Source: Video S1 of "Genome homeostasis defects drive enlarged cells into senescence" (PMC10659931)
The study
The authors use the Cdk4/6 inhibitor palbociclib to hold human cells in G1 for days, either letting them grow or constraining their size, then wash the drug out and ask how cell size affects later cell-cycle progression.

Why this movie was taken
It shows cycling hTERT-RPE1 cells, listed separately from the movies of cells released from a G1 arrest. The cells carry FUCCI reporters: mCherry-Cdt1(30-120), magenta, marks G1; mAG1-geminin(1-110), green, accumulates once a cell has entered the cycle (S/G2/M). Fluorescence is overlaid on brightfield (grey). Single panel, 2D culture, 20x air objective, 37°C and 5% CO2. The methods give one image every 5 to 6 min; no clock or scale bar is visible in the supplied frames, and the total duration of this file is not stated.

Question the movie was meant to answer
In cycling cells, how do the two reporters change over time in individual cells, and what do cell divisions and their outcomes look like?

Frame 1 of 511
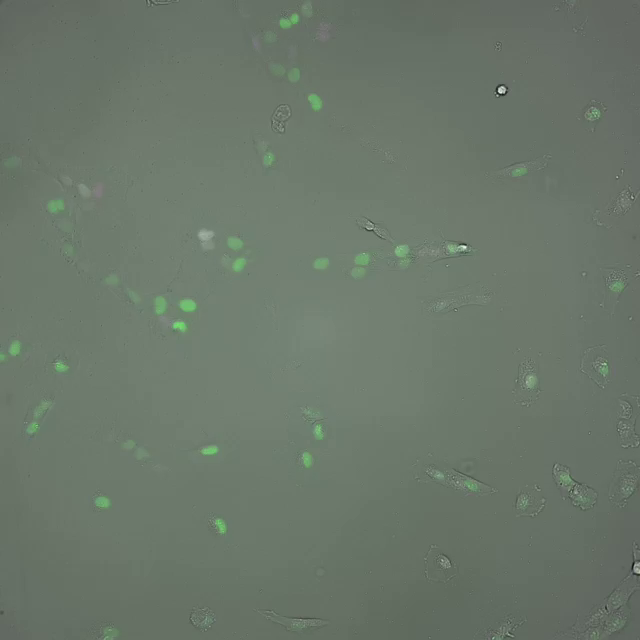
These are hTERT-RPE1 cells, immortalised human retinal pigment epithelial cells, spread sparsely enough to move and divide freely. Two ubiquitin ligases drive their FUCCI reporters. In G1, APC/C-Cdh1 destroys the geminin fragment while the Cdt1 fragment builds up in the nucleus. When Cdh1 is switched off near S-phase entry, geminin accumulates, and SCF-Skp2 removes Cdt1. Geminin then rises through S and G2 until APC/C destroys it at mitosis, returning the daughters to G1. The movie asks how regularly cycling cells repeat this sequence and whether their divisions produce healthy daughters, a reference for cells released from a long Cdk4/6 block.

The population looks asynchronous but weighted toward S/G2: most labelled nuclei carry geminin, from faint to strong, probably reflecting different times since S-phase entry as well as cell-to-cell differences in expression. Only a few nuclei show weak Cdt1, and a few pale ones seem to hold both reporters, as expected near the G1/S transition. Most cells with visible outlines are flat and spread, some elongated, so they are attached and in interphase. Closely paired nuclei could be sisters or simply neighbours. One small, refractile round body could be a mitotic or a dying cell; a single frame cannot tell.

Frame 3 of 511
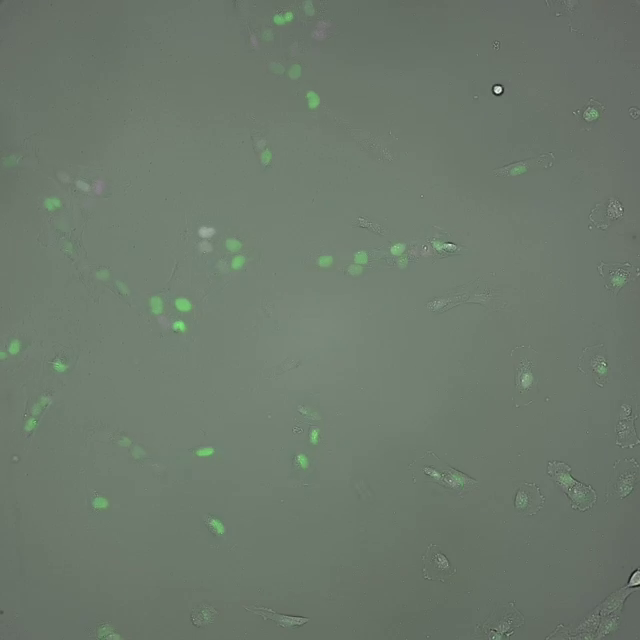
The cells' cycle state holds steady while their shapes and positions change. Over two imaging intervals, about 10 to 12 minutes, strongly geminin-positive nuclei keep their signal and the few Cdt1-positive ones stay weak, with no clear switch between reporters. That fits the biology: S and G2 take hours, so geminin gains little in this time, whereas APC/C-driven loss at mitosis should be conspicuous within a few frames. No followable labelled cell shows such a loss or divides here.

Actin-based motility works faster. In the elongated pair on the sparser side, one end draws in and the two nuclei come closer together, probably as adhesions release and actomyosin contracts. A narrow, refractile two-lobed cell, with no clear reporter signal, flattens; it may be respreading, after division or simply after retraction.

The small round body stays round and unlabelled without dividing or attaching, which weakens the mitotic reading and makes a detached or dead cell more likely.

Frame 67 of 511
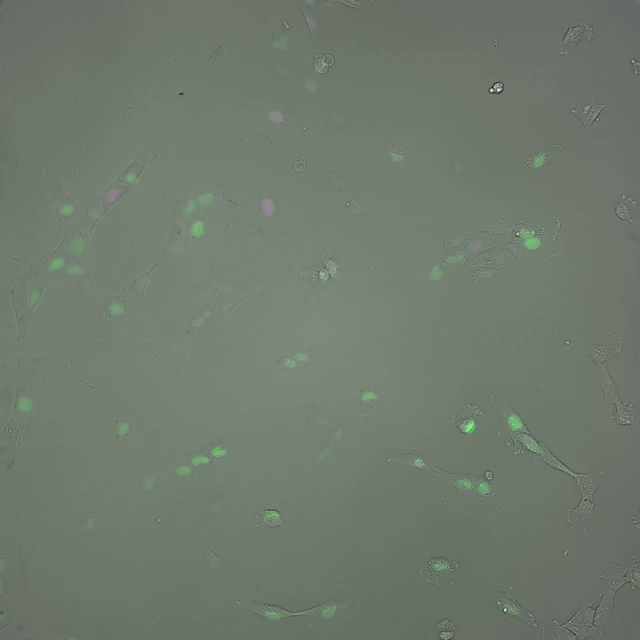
Several cells have passed through mitosis over these roughly five to six hours, confirming that the strongest geminin signals marked cells nearing division. In the cluster of three bright nuclei, two rounded daughter pairs appear after about an hour; the third nucleus divides about two hours later, so even neighbours differ. Near the centre, a rounded geminin-positive cell gives way to two pale nuclei in a respreading patch, as expected if APC/C destroys geminin at mitotic exit. Most daughters flatten without strong Cdt1, presumably because it takes hours to rebuild.

One division is slow. A geminin-positive cell alone on the sparser side stays round for 35 to 40 minutes, showing a metaphase bar, before it splits. Its unlabelled daughters remain pressed together as one small, angular patch.

The brightest mixed nucleus becomes Cdt1-dominant without ever rounding. Its Cdt1 hardly changes, while its geminin falls by about half in roughly two and a half hours and by about four fifths at the end of the interval. Newborn daughters here clear geminin much faster and lack Cdt1, so early G1 is unlikely. Entry into S phase predicts the opposite change. Withdrawal from S or G2 is therefore plausible: in other work, damaged RPE cells leave G2 through p21 and APC/C-Cdh1 without dividing [PMC5418196]. Nothing here reports damage.

The unattached round body becomes lobed and never respreads, strengthening the dying-cell reading.

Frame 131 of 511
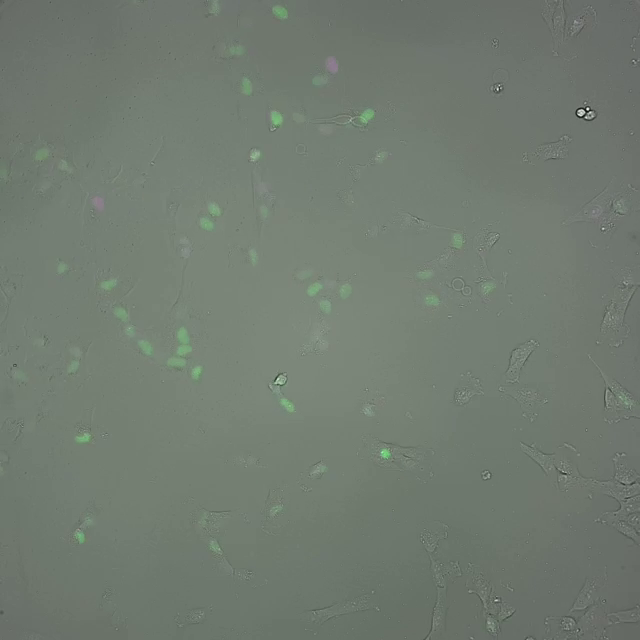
Over these five to six hours the population keeps cycling, and both halves of the geminin rhythm are now visible. The two brightest geminin nuclei on the sparser side round up and split within about 5 minutes of each other. Both lose most of their geminin within 10 to 15 minutes of splitting, and the daughters spread almost signal-free after APC/C takes over. Other cells round up at different times; in some, geminin fills the whole rounded cell, as expected once the nuclear envelope breaks down.

Near the centre, pale nuclei gradually become clearly geminin-positive over hours, ending as bright clusters. This slow gain contrasts with the loss around mitosis and suggests Cdh1 inactivation and S-phase entry. Few pass through an obvious Cdt1-bright stage, so G1 may be short or the Cdt1 reporter weak.

Two nuclei stay Cdt1-positive throughout, pointing to longer G1 or quiescence. One is the nucleus that lost geminin without dividing.

One division ends badly. The two unlabelled daughters of the slow mitosis on the sparser side, still side by side, die in turn. The first blebs abruptly about five hours after birth; its sister collapses roughly one and a half to two hours later, and neither respreads. Their long mitosis may have contributed, for example through chromosome errors or stress, but no marker here shows that.

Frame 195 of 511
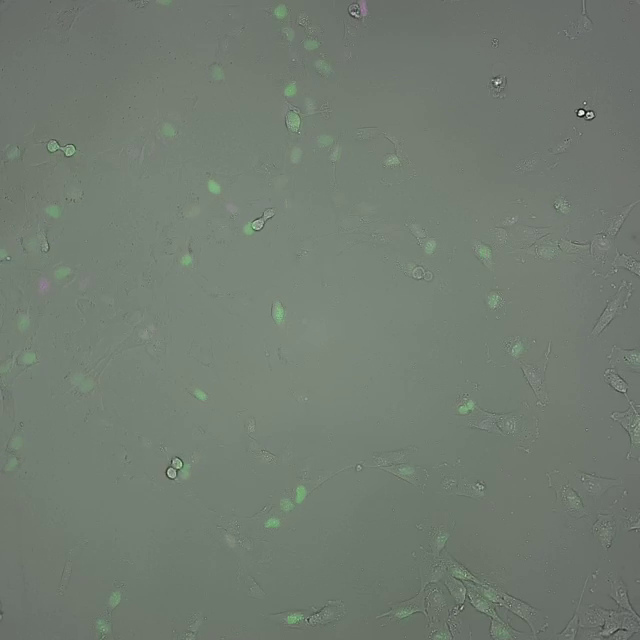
Divisions become more frequent through this interval: roughly twice as many cells round and split in its second half as in its first, although the number of geminin-positive nuclei hardly changes. Many cells must therefore have reached late G2 at about the same time, a partial synchrony perhaps left from plating or from shared ancestry.

The daughter pairs present together now show successive stages of mitotic exit. One pair, still joined by a thin bridge at the end of cytokinesis, keeps geminin in both cell bodies. Two other pairs are already pale although still rounded or just elongating, so APC/C appears to clear most geminin before daughters finish respreading.

The brightest nucleus, in a spread cell, held its signal for over three hours before the cell rounded; the signal then dropped sharply as it divided.

Cells born early in the interval have had hours in G1, yet few nuclei become Cdt1-bright. The reporter may be weakly visible, or these G1 phases may be too short to build it up; in a companion movie of this study, cells released from a long G1 arrest start with clear Cdt1 signal. Two persistent Cdt1-positive nuclei still gain no geminin, now after about 14 to 19 hours, strengthening the case for prolonged G1 or quiescence.

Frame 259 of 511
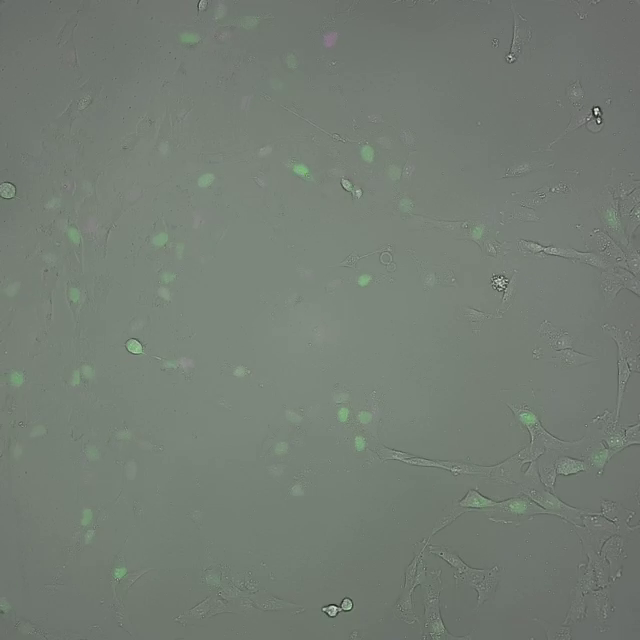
Mitoses are at their most frequent so far, and geminin loss repeatedly accompanies division. More than 30 cells round and split over these five to six hours, against some two dozen in the previous interval. All three geminin-positive neighbours divided: two within 15 to 18 minutes of each other, the dimmest about an hour later, and only paler nuclei were left there afterward. Late in the interval, a strongly positive cell on the sparser side gave way within about an hour to elongated, nearly signal-free cells, daughters that APC/C had cleared and that respread quickly. Two rounded cells now hold geminin throughout their bodies, as expected in mitosis before APC/C finishes its work.

Several dim nuclei now show a faint Cdt1 tint. One came from a pale pair and held it for roughly five hours, supporting a G1 reporter that works but is hard to see. The bright Cdt1-positive cell near the edge still gains no geminin; the other long-lived one drifted out of view, so its fate is unknown.

A flat cell with little reporter signal broke up into blebs between two successive images, typical of apoptosis. It lay in a small patch that included the daughters of a division about two hours earlier, so it may have been one of them.

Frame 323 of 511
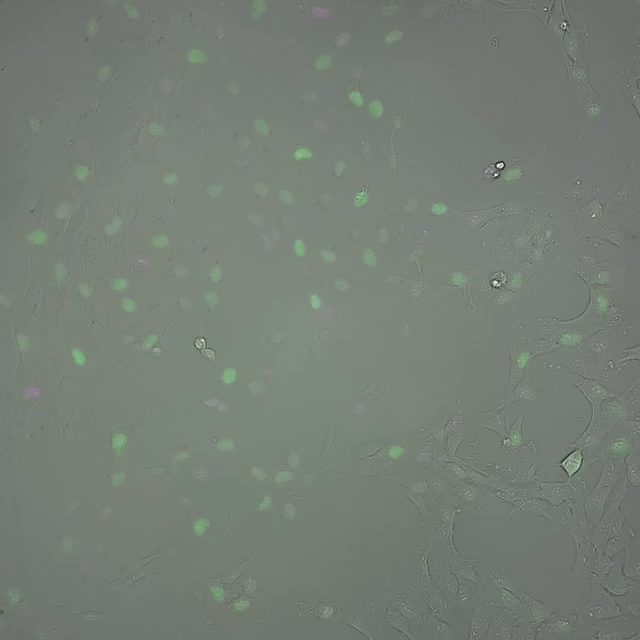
S-phase entry now outpaces division, and the population is growing denser. Only about half as many cells divide as in the previous interval, while geminin-positive nuclei rise from under 30 to about 45. Much of this is a gradual rise in pale nuclei, probably daughters of the recent divisions losing Cdh1 activity together, although cells migrating in also contribute.

One cell on the sparser side can be followed from its first visible geminin to division, which comes early in this interval, roughly seven to nine hours later. That is a direct estimate of S, G2 and mitosis combined.

Divisions remain staggered. The joined pair near the centre respread within about an hour. Later, a neighbouring cell was caught pinching in two, already nearly free of geminin, so APC/C had cleared much of it by cytokinesis; another pair is still joined now. An angular, compact cell on the sparser side released its geminin from the nucleus about 20 to 25 minutes ago and is in mitosis.

The long-lived Cdt1-positive cell near the edge still gains no geminin. Another re-enters close to where the earlier one left, four to five hours on and equally bright, so it is probably the same cell. A third Cdt1-positive nucleus, two-lobed, has persisted near the centre; an abnormal division could leave such a nucleus. The blebbed body condensed and never respread, supporting apoptosis.

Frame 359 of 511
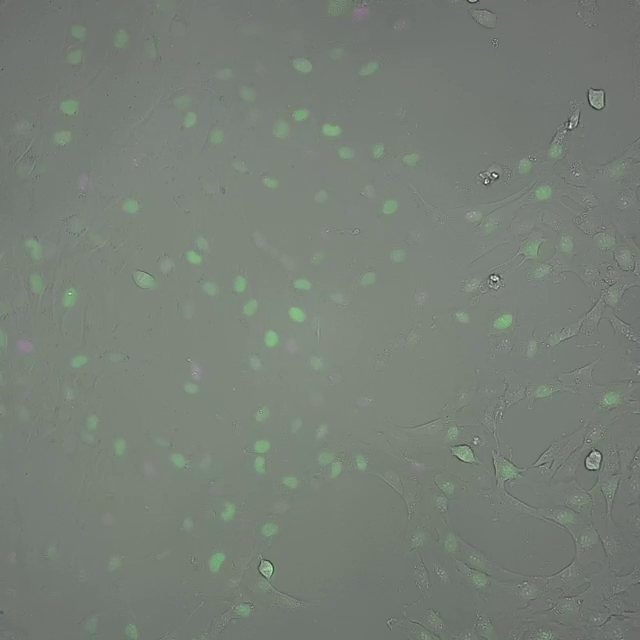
Many cells are building up geminin while few divide, so the population is loading for mitosis. Geminin-positive nuclei rise from about 45 to between 60 and 70 over these three to three and a half hours, but only about ten cells divide, most of them singly. By the end, several compact cells hold geminin throughout, probably entering mitosis.

The divisions that can be followed show that APC/C removes geminin late. Near the centre, a strongly geminin-positive nucleus gave way to a cell pinching in two with its signal still high; 10 to 12 minutes later its daughters were pale. A second bright cell contracted with geminin throughout its body, then was replaced within about half an hour by a pale, joined pair that soon flattened. A nearby pair, present at the same moment, still held geminin, so cells differ in how far degradation has gone when daughters first separate.

The angular cell noted earlier split within 5 to 6 minutes, and its daughters had flattened, nearly free of geminin, 10 to 12 minutes after that.

Both strongly Cdt1-positive cells still gain no geminin. The two-lobed Cdt1-positive nucleus also persists. The refractile bodies stay unspread, consistent with death, whereas the pairs that could be followed flattened normally.

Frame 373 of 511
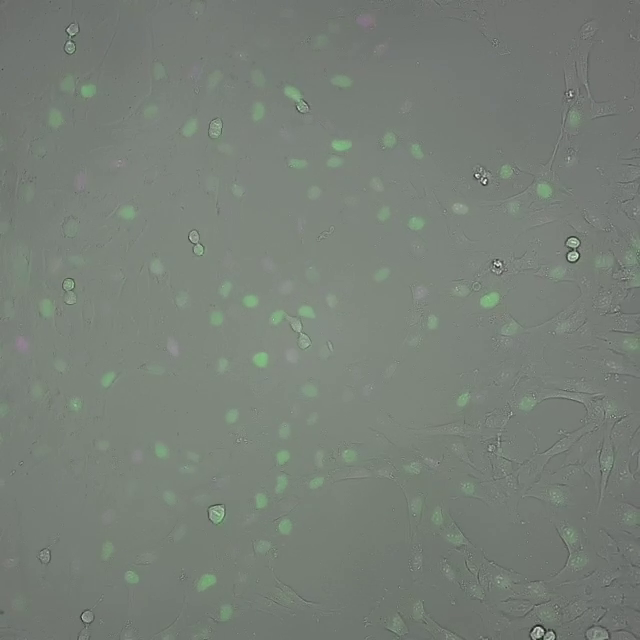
The cells are in a burst of mitoses, and several can now be followed from entry to exit. Near the centre, a strongly geminin-positive cell contracted as the signal spread from its nucleus through the cell, consistent with nuclear envelope breakdown. It rounded, then became a pale joined pair, taking roughly 25 to 30 minutes in all. Most of the loss fell in the last 10 to 12 minutes, fitting abrupt APC/C activation around anaphase.

A nearby cell divided on a similar schedule with much weaker geminin, so brightness alone does not predict who divides next; expression probably differs between cells. Several compact cells that held geminin throughout at the start did divide, confirming they were entering mitosis.

About half a dozen pairs are now joined or still rounded, while earlier ones have flattened. Some fifteen cells divided in little more than an hour, more than in the whole previous interval. Cell number cannot have grown that much, so part of the burst must be shared timing, as expected if many are descendants of the earlier run of divisions. The Cdt1-positive cells remain undivided, and the refractile bodies never respread.

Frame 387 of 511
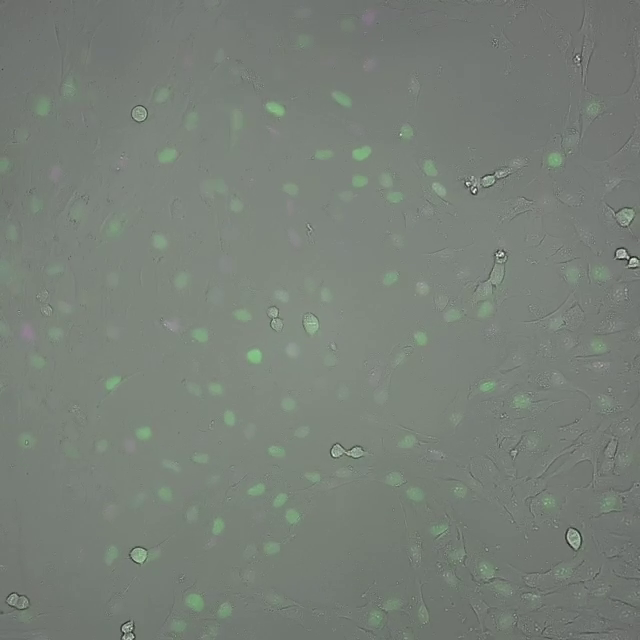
The cells are still dividing rapidly, and two neighbours can be followed through complete divisions. On the sparser side, the brightest geminin-positive nucleus keeps its signal until geminin spills through the cell, consistent with nuclear envelope breakdown. The cell contracts and, about 25 to 30 minutes after the spill, has become two round daughters still holding some geminin. Within another 10 to 12 minutes they are pale and elongating. A smaller neighbour divides almost in parallel but is already pale while its daughters are joined, so geminin clearance is not locked to one stage of separation.

Near the centre, one rounded cell has just split into a pale pair. Beside it, a cell with diffuse geminin rounds up and now shows a bar across its middle, probably the metaphase plate, with APC/C yet to clear geminin. Another very bright nucleus nearby stays in interphase throughout.

The Cdt1-positive cells persist undivided. The refractile bodies remain unspread, while daughters beside them respread normally.

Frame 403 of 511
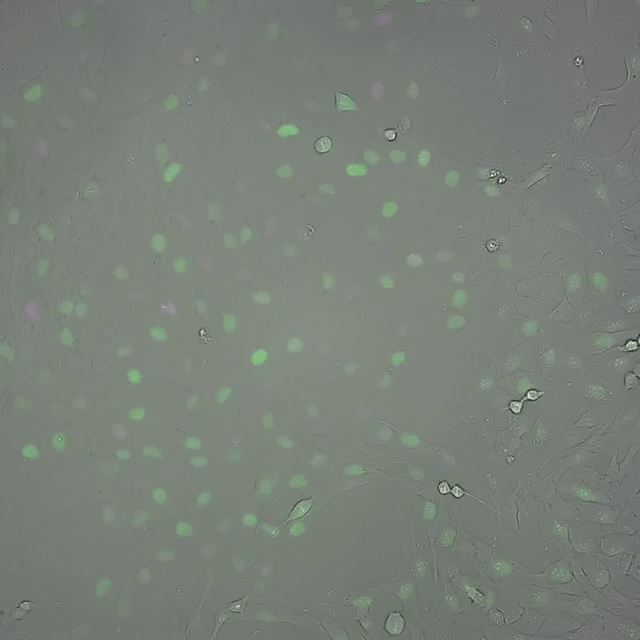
The cells keep dividing in quick succession, and several now pass through the last steps of mitosis in view. The barred cell near the centre became a pale, joined pair within about 15 to 18 minutes and had flattened 10 to 12 minutes later, so that bar was indeed a metaphase plate. Another cell, still flat with moderate geminin, was rounded and pale about 15 minutes later, with two separated bars that probably mark anaphase chromosomes. It was a bridged pair after another 10 to 12 minutes, and one daughter is already respreading. Geminin had therefore largely gone before this cell's cleavage, consistent with APC/C acting by anaphase.

Beside it, two neighbours enter mitosis: geminin spread through each cell, and one has rounded while the other is contracting. The brightest nuclei nearby stay in interphase, so intensity still fails to rank cells by division time.

The Cdt1-positive cells gain no geminin. A new refractile cluster appeared suddenly near the centre; it may be drifting debris rather than a fresh death.

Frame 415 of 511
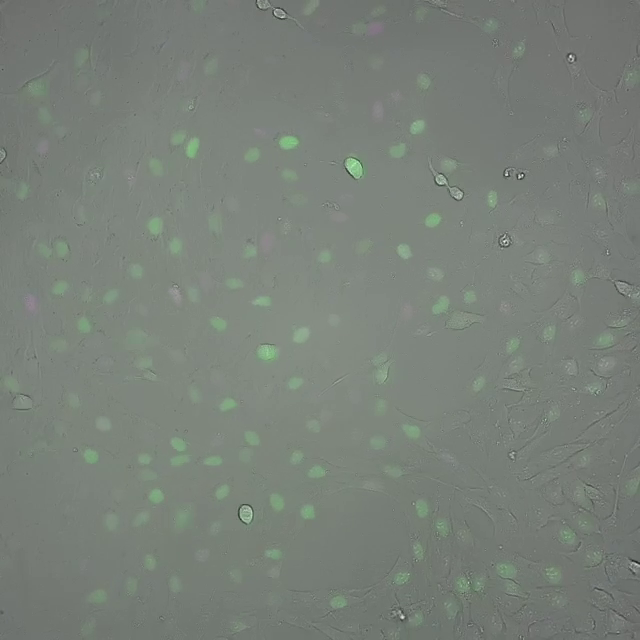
Cells keep entering and leaving mitosis. Both neighbours caught entering it last time were pale joined pairs within 10 to 12 minutes; the rounded one's daughters had flattened by about 20. A moderately geminin-positive cell near the centre ran the whole course: geminin spread through it, it rounded, then it was a pale pair about 20 minutes after the spread, flattening 10 minutes later.

Two of the brightest nuclei then followed, so they were probably in late G2. In one, geminin spilled through the cell, which drew in its edges over about 20 minutes and now shows a bar, probably the metaphase plate. The other spread its geminin later and is already compacting. Both remain strongly positive, as expected if the spindle checkpoint still restrains APC/C from degrading geminin. A third, equally bright nucleus stays in interphase, and the moderate cell went first, so brightness remains a poor clock.

The two strongest Cdt1-positive cells persist without geminin. The central refractile cluster vanished within about 20 minutes, supporting drifting debris.

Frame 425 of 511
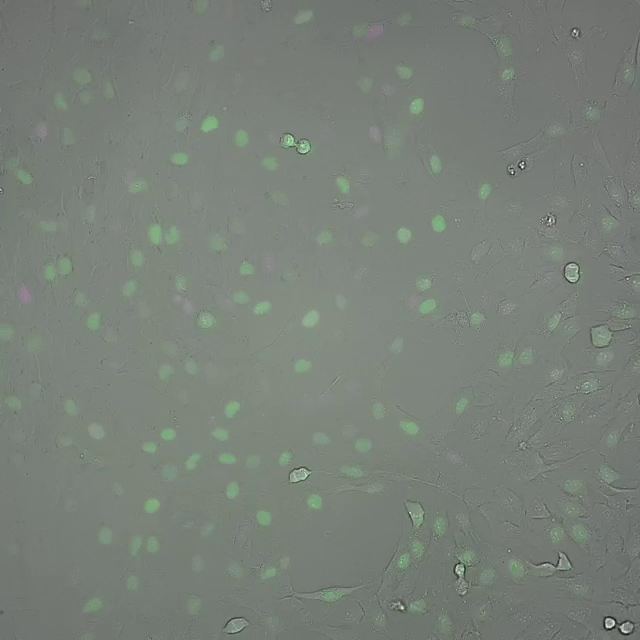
The last very bright nucleus in this group has now divided, about 35 to 50 minutes behind the first two, which supports late G2 for all three. It stayed in interphase while the others separated; then its geminin spilled through the cell, and it compacted into a joined pair 25 to 30 minutes later. Very high geminin therefore seems to signal approaching division here, so I would soften "brightness is a poor clock": it mainly misleads when comparing cells with different expression.

The barred cell split within 10 to 12 minutes with both daughters still strongly geminin-positive, so APC/C finished clearing the reporter as they respread over the next half hour. The other bright cell rounded, split and flattened faster, and was pale within about 30 minutes.

A cell with almost no visible geminin also rounded, showed a bar and divided. It probably expresses little reporter, so a dark nucleus is not necessarily in G1. A rounded cell in the crowded region now shows two bars, probably anaphase. The Cdt1-positive cells still gain no geminin.

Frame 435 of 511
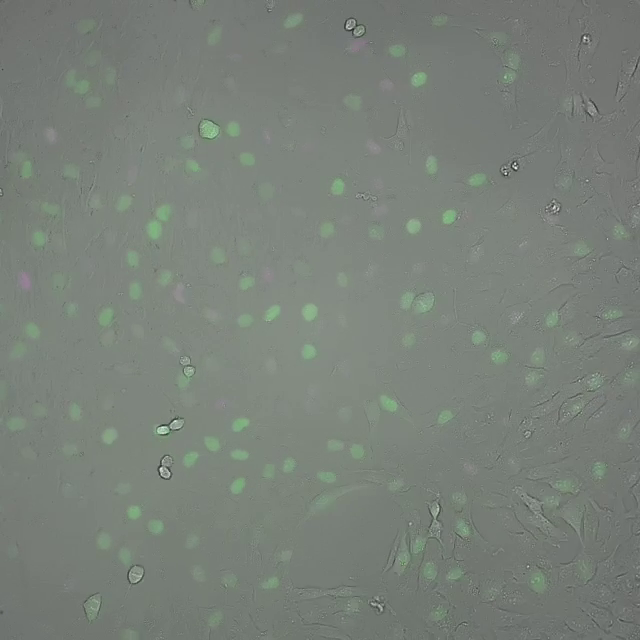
The burst of mitoses continues, and one division suggests that the cell keeps a memory of its interphase shape. A spindle-shaped, geminin-positive cell beside the gap rounded within 10 to 12 minutes but stayed tethered by thin fibres at both ends of its former long axis. It split along that axis 10 to 15 minutes later, and its daughters stretched out along the fibres. In other adherent cells, retraction fibres are thought to orient the spindle; spindles can also align with a cell's long axis without adhesive cues [PMC7521479]. The fibres here make the first explanation likely for the respreading, but do not decide what turned the spindle.

Near the centre, a neighbour's geminin spread through the cell, which became a pale joined pair about 20 to 25 minutes later and soon flattened. Most of its geminin went in the last 10 to 12 minutes, again fitting APC/C action around anaphase. Two adjacent rounded cells split almost together, one after showing a metaphase bar. The two-bar cell became a pair, confirming anaphase.

Another very bright nucleus has now spilled its geminin as its cell rounds, supporting late G2. The strongest Cdt1-positive cells still gain none, and the followed daughters respread normally.

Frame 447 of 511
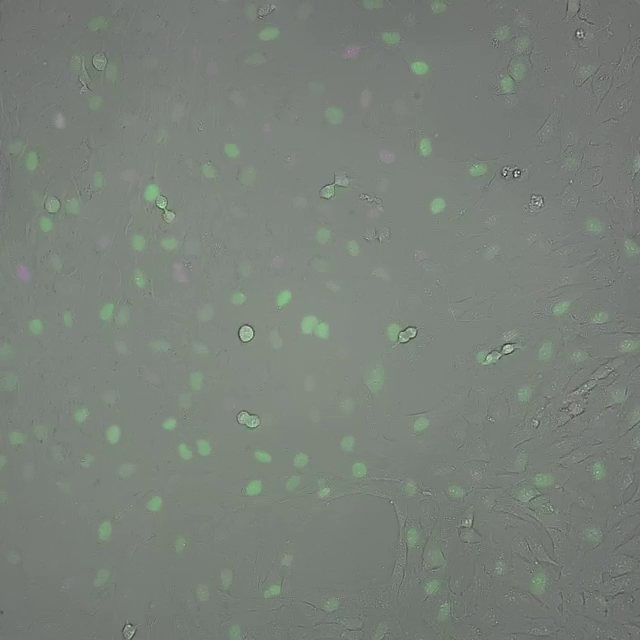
The cells keep dividing at a high rate, and both bright and pale cells run through mitosis on similar schedules. The bright cell that had spilled its geminin was a pale pair within 10 to 12 minutes, confirming it was entering mitosis. Near the centre, another bright cell released geminin from its nucleus, formed a bar, probably the metaphase plate, and became a joined pair in about 20 to 25 minutes. A weakly labelled neighbour went from diffuse signal to flattening daughters in about half an hour. Reporter level therefore seems not to set the pace of mitosis.

In two places, one of two adjacent bright cells divided while the other stayed in interphase, so proximity does not synchronise them. Two other bright nuclei now touch because they moved together, not through division.

An elongated cell on the crowded side also split along its long axis, supporting shape memory. The strong Cdt1-positive cells still gain no geminin, and the followed daughters flatten normally.

